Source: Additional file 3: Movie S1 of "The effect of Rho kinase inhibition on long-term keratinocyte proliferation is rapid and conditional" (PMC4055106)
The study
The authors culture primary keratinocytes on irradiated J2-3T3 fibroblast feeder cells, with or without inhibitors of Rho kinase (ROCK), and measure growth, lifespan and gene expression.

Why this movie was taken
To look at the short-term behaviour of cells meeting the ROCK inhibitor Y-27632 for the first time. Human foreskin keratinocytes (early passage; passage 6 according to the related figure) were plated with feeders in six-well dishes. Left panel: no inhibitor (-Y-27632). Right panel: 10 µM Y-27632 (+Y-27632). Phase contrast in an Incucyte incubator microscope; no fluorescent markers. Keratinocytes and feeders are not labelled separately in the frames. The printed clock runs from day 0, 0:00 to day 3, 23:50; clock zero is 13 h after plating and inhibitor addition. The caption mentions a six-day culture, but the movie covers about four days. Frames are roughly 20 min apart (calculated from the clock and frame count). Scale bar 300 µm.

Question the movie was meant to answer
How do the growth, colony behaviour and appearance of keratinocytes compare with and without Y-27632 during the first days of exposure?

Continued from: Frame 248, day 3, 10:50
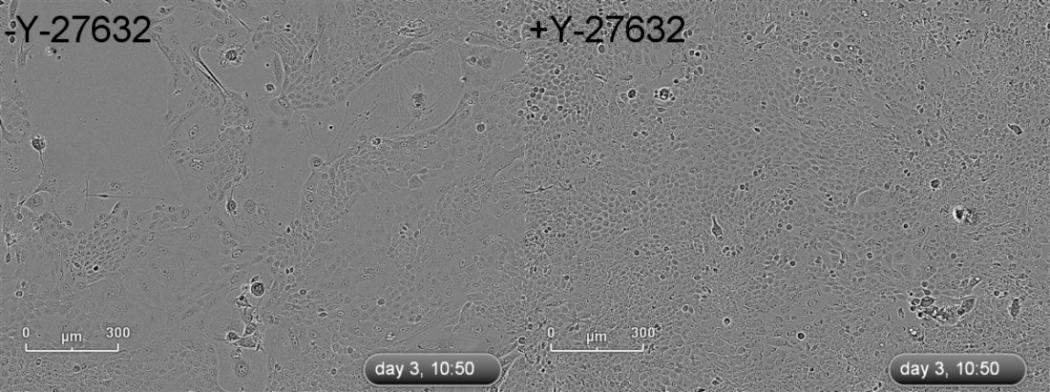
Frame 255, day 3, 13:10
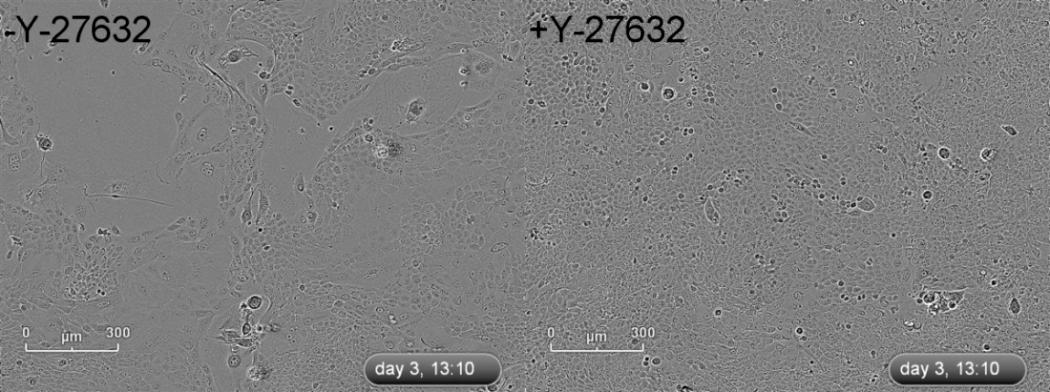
Keratinocytes in Y-27632 stay closed around large, probably feeder, cells that are losing their spread. In the close-up, the large flat cell shrinks from roughly 100 to 60 µm across, becoming a sharp-edged polygon by 12:30, which favours retraction over the overlap I suggested last time. The cluster of large granular cells draws together too, and a spindle cell nearer the middle shortens its tail and broadens. Crowding or failing adhesion could drive this, and ROCK inhibition need not abolish all contraction. An angular cell visible at 11:50 is probably the bright oval seen at its site by 12:30; it is still rounded at 13:10. Small dark cells, often paired, become more numerous in the sheet's centre, consistent with continuing division, although their tight clusters could include cells being extruded.

Untreated islands remain separated by bare dish, but the colony above the main dome pushes a pointed lobe into the cleft by 12:30, nearly bridging it. Rounded cells persist on the facing margin, so this is mainly migration, with division uncertain.

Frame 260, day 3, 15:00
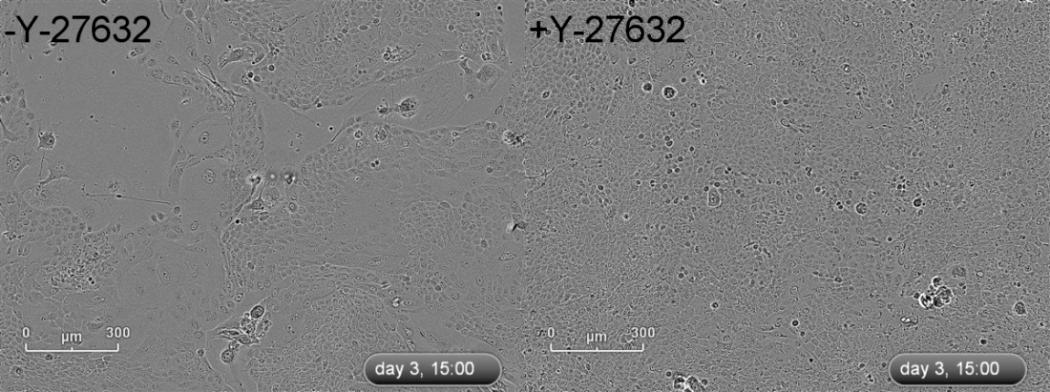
Large, probably feeder, cells trapped in the Y-27632 layer are losing their grip while the keratinocytes stay continuous around them. In the close-up, the granular group pulls in its sharp-edged extension by 13:50 and shrinks from roughly 150 to 100 µm across, becoming a cluster of rounded bodies by 14:20. Crowding, failing adhesion or death could drive this, and the retraction suggests that some contractility survives ROCK inhibition. The neighbouring oval cell loses its tail and rounds. A small bean-shaped cell is gone by 13:50, while the cell that had rounded up by 12:30 is still present then and gone by 14:20, probably by detachment after more than an hour of rounding, too long for a normal mitosis. A pair of large round bodies appears above the cluster at 14:20 but fades by 15:00, so division is uncertain. Small dark pairs still come and go, consistent with keratinocyte mitosis.

Untreated islands remain separate: the cleft above the main dome is still not bridged. Bright granular material on the dome's rim largely disappears by 13:30, again favouring shedding, and the stellate cell in the cleft gains an elongated neighbour by 14:40.

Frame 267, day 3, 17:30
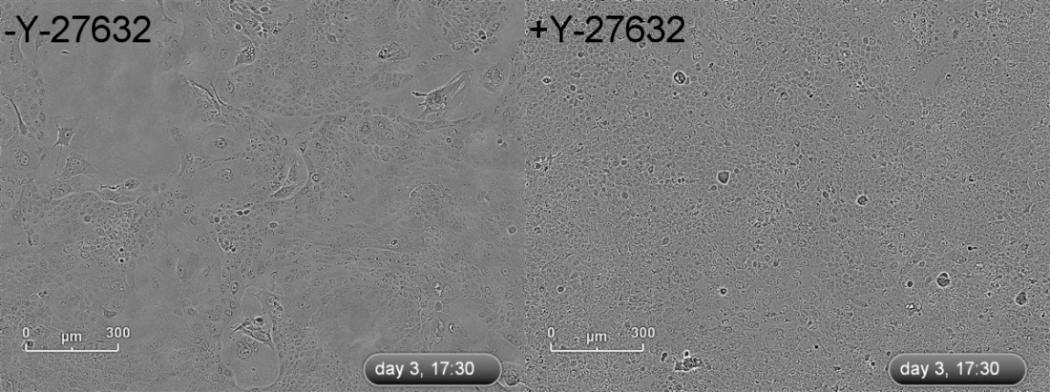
Loosely held cells come off both cultures at about the same time, while the Y-27632 epithelium stays closed. Until 17:00 its remnants loosen gradually: the granular cluster separates into about five round bodies, and blurred round bodies appear for single time points, so they are probably afloat. By 17:30 one cluster body remains, the dark round cell in the close-up is gone, and small dark cells are sharply reduced. Both fields also shift slightly, so the dish was probably handled, perhaps for a medium change; altered focus may hide some cells. Because mitotic cells grip weakly too, their loss does not distinguish division from death, and my earlier counts of dividing cells probably included loose ones. A smooth patch in the upper sheet becomes clearer, either a thin flat cell or a small gap.

Untreated islands lose most rim and cluster debris. In the cleft, a round cell extends a long tail from 15:40; at 17:30 a stellate, feeder-like cell lies there, re-spread or uncovered by detachment.

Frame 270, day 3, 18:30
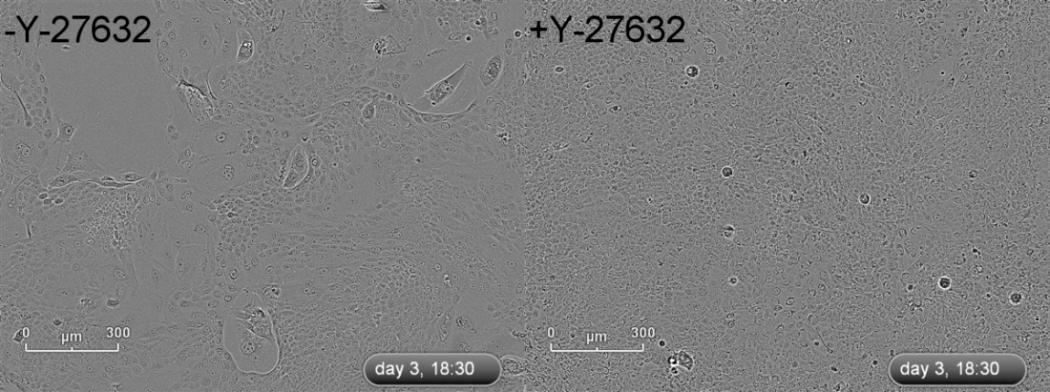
Keratinocytes in Y-27632 remain a closed sheet, and the rounded cells left on it become more compact. In the close-up, the largest one is lobed at 17:30, carries a smaller body on its flank at 17:50, draws out to a point by 18:10 and is a smaller, smooth sphere by 18:30. This fits a large bleb or attached fragment being taken in or lost better than division, since no equal daughters appear; a neighbour also becomes rounder. Small dark cells stay scarce an hour after the probable handling. Mitosis should replenish rounded cells within that time, so many I counted as dividing were probably loose, unless handling briefly slowed division.

Untreated feeder-like cells appear to re-spread: the spiky one above the main dome broadens into a granular spindle, and spindle cells line up along the lower-left colony's bare margin. This favours temporary retraction around handling, although sharper focus since 17:30 exaggerates the change. The islands advance little.

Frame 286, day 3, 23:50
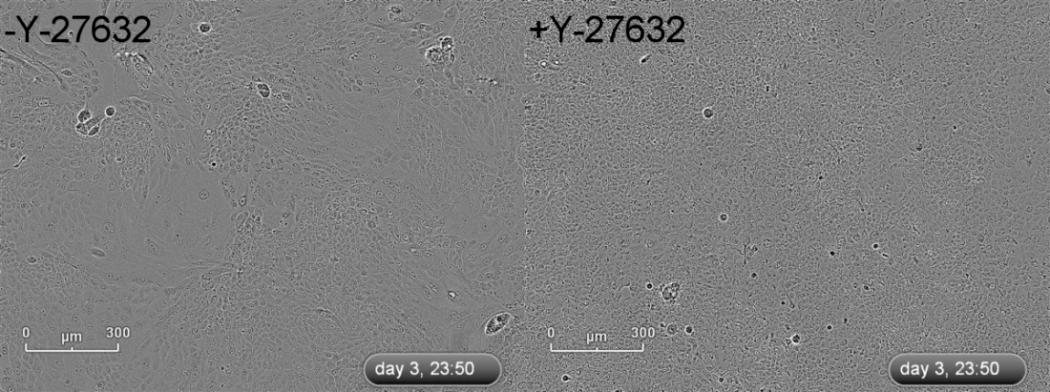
Untreated keratinocytes now close most of their remaining open space, while feeder-like cells lose their spread. The side margin of the upper bare area advances over 100 µm, narrowing the opening from roughly 400 to 200 µm by 22:10 and nearly sealing it by 23:50. The large flat cell near the bottom rounds into a granular body by 22:10 and is gone at the end, with keratinocytes where it lay. The flat pair near the top and the spindle cells along the margin also collapse into bright clumps. Crowding, failing adhesion or death could cause this. My picture of separate, barely advancing islands was therefore too static: growth without inhibitor lags but approaches confluence.

Keratinocytes in Y-27632 stay closed and more finely packed, consistent with greater accumulation, though seeding and immigration remain confounders. Two long-rounded cells vanish by 21:10 and 22:10 without leaving gaps, supporting detachment. Both fields drift upward similarly, so that shared movement is not evidence of sheet flow.

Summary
Keratinocytes divide, adhere and crawl as sheets on a feeder-conditioned surface. ROCK-driven myosin tension would normally help keep their colonies compact. At day 0, 0:00, 13 h into treatment, both cultures held small groups among stellate, probably feeder, cells, with more keratinocytes in the Y-27632 field. Untreated groups moved and merged as tight islands, while many treated groups strung out as loose chains until about day 1, 0:00. Treated groups then filled in, formed pavements by day 1, 12:10, and joined as streaming sheets on day 2. Those sheets retreated and re-advanced before closing around day 3, 0:00 to 3:00, then packed more finely. Untreated colonies, often with small-celled rims around flat interiors, spread slowly and closed most remaining space only by day 3, 23:50. Probable feeders were displaced, trapped, rounded up and lost in both cultures. Y-27632, probably through lowered ROCK activity, thus loosened early cohesion without preventing collective movement or a closed epithelium.

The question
The movie answers partly. Y-27632-treated keratinocytes cover the field about a day earlier: they are extensive at day 2, 9:20 and essentially closed at day 3, 3:10, when untreated islands still border bare dish. At day 3, 23:50 treated cells are small, uniform and densely packed; untreated cells nearly fill the field but vary more in size. Colonies begin looser with inhibitor, then merge into flowing sheets. Faster growth is likely, but the treated field started denser, gained immigrants and is only one field. In other work on foreskin keratinocytes, Y-27632 improves early attachment and cell-cycle progression, partly through targets besides ROCK (PMC10508688), so both a head start and faster division are plausible. Division, survival, attachment and migration cannot be separated here, and rounded cells proved unreliable as mitoses. Lifespan and gene expression are not addressed.

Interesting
First, treated sheets reverse and decompress: the lower mass leaves bare dish by day 2, 15:30 and returns by 22:10, while a zone of tightly packed cells travels through the upper sheet farther than the cells themselves move. Lower tension may keep the epithelium fluid. The movement is certain, the cause is not. Density-matched cultures, flow tracking and myosin and E-cadherin imaging, with blebbistatin for comparison, would test it.

Second, untreated colonies contain large, flat cells inside small-celled rims from day 1, 12:10, whereas the treated layer ends uniform. Y-27632 may delay differentiation; trapped feeders or lower density could also explain the flat cells. My confidence is moderate. Involucrin or keratin 10 staining with EdU and a feeder label would test it.

Third, probable feeders round up and vanish as keratinocytes close around them, in treated cultures (day 3, 13:10 to 17:30) and untreated ones (by day 3, 23:50). Crowding may detach them independently of ROCK, although irradiation could kill them anyway, and probable handling of the dish near day 3, 17:30 cleared loose cells from both. My confidence is low to moderate. Labelled feeders with a caspase reporter, cultured with and without keratinocytes, would separate these.

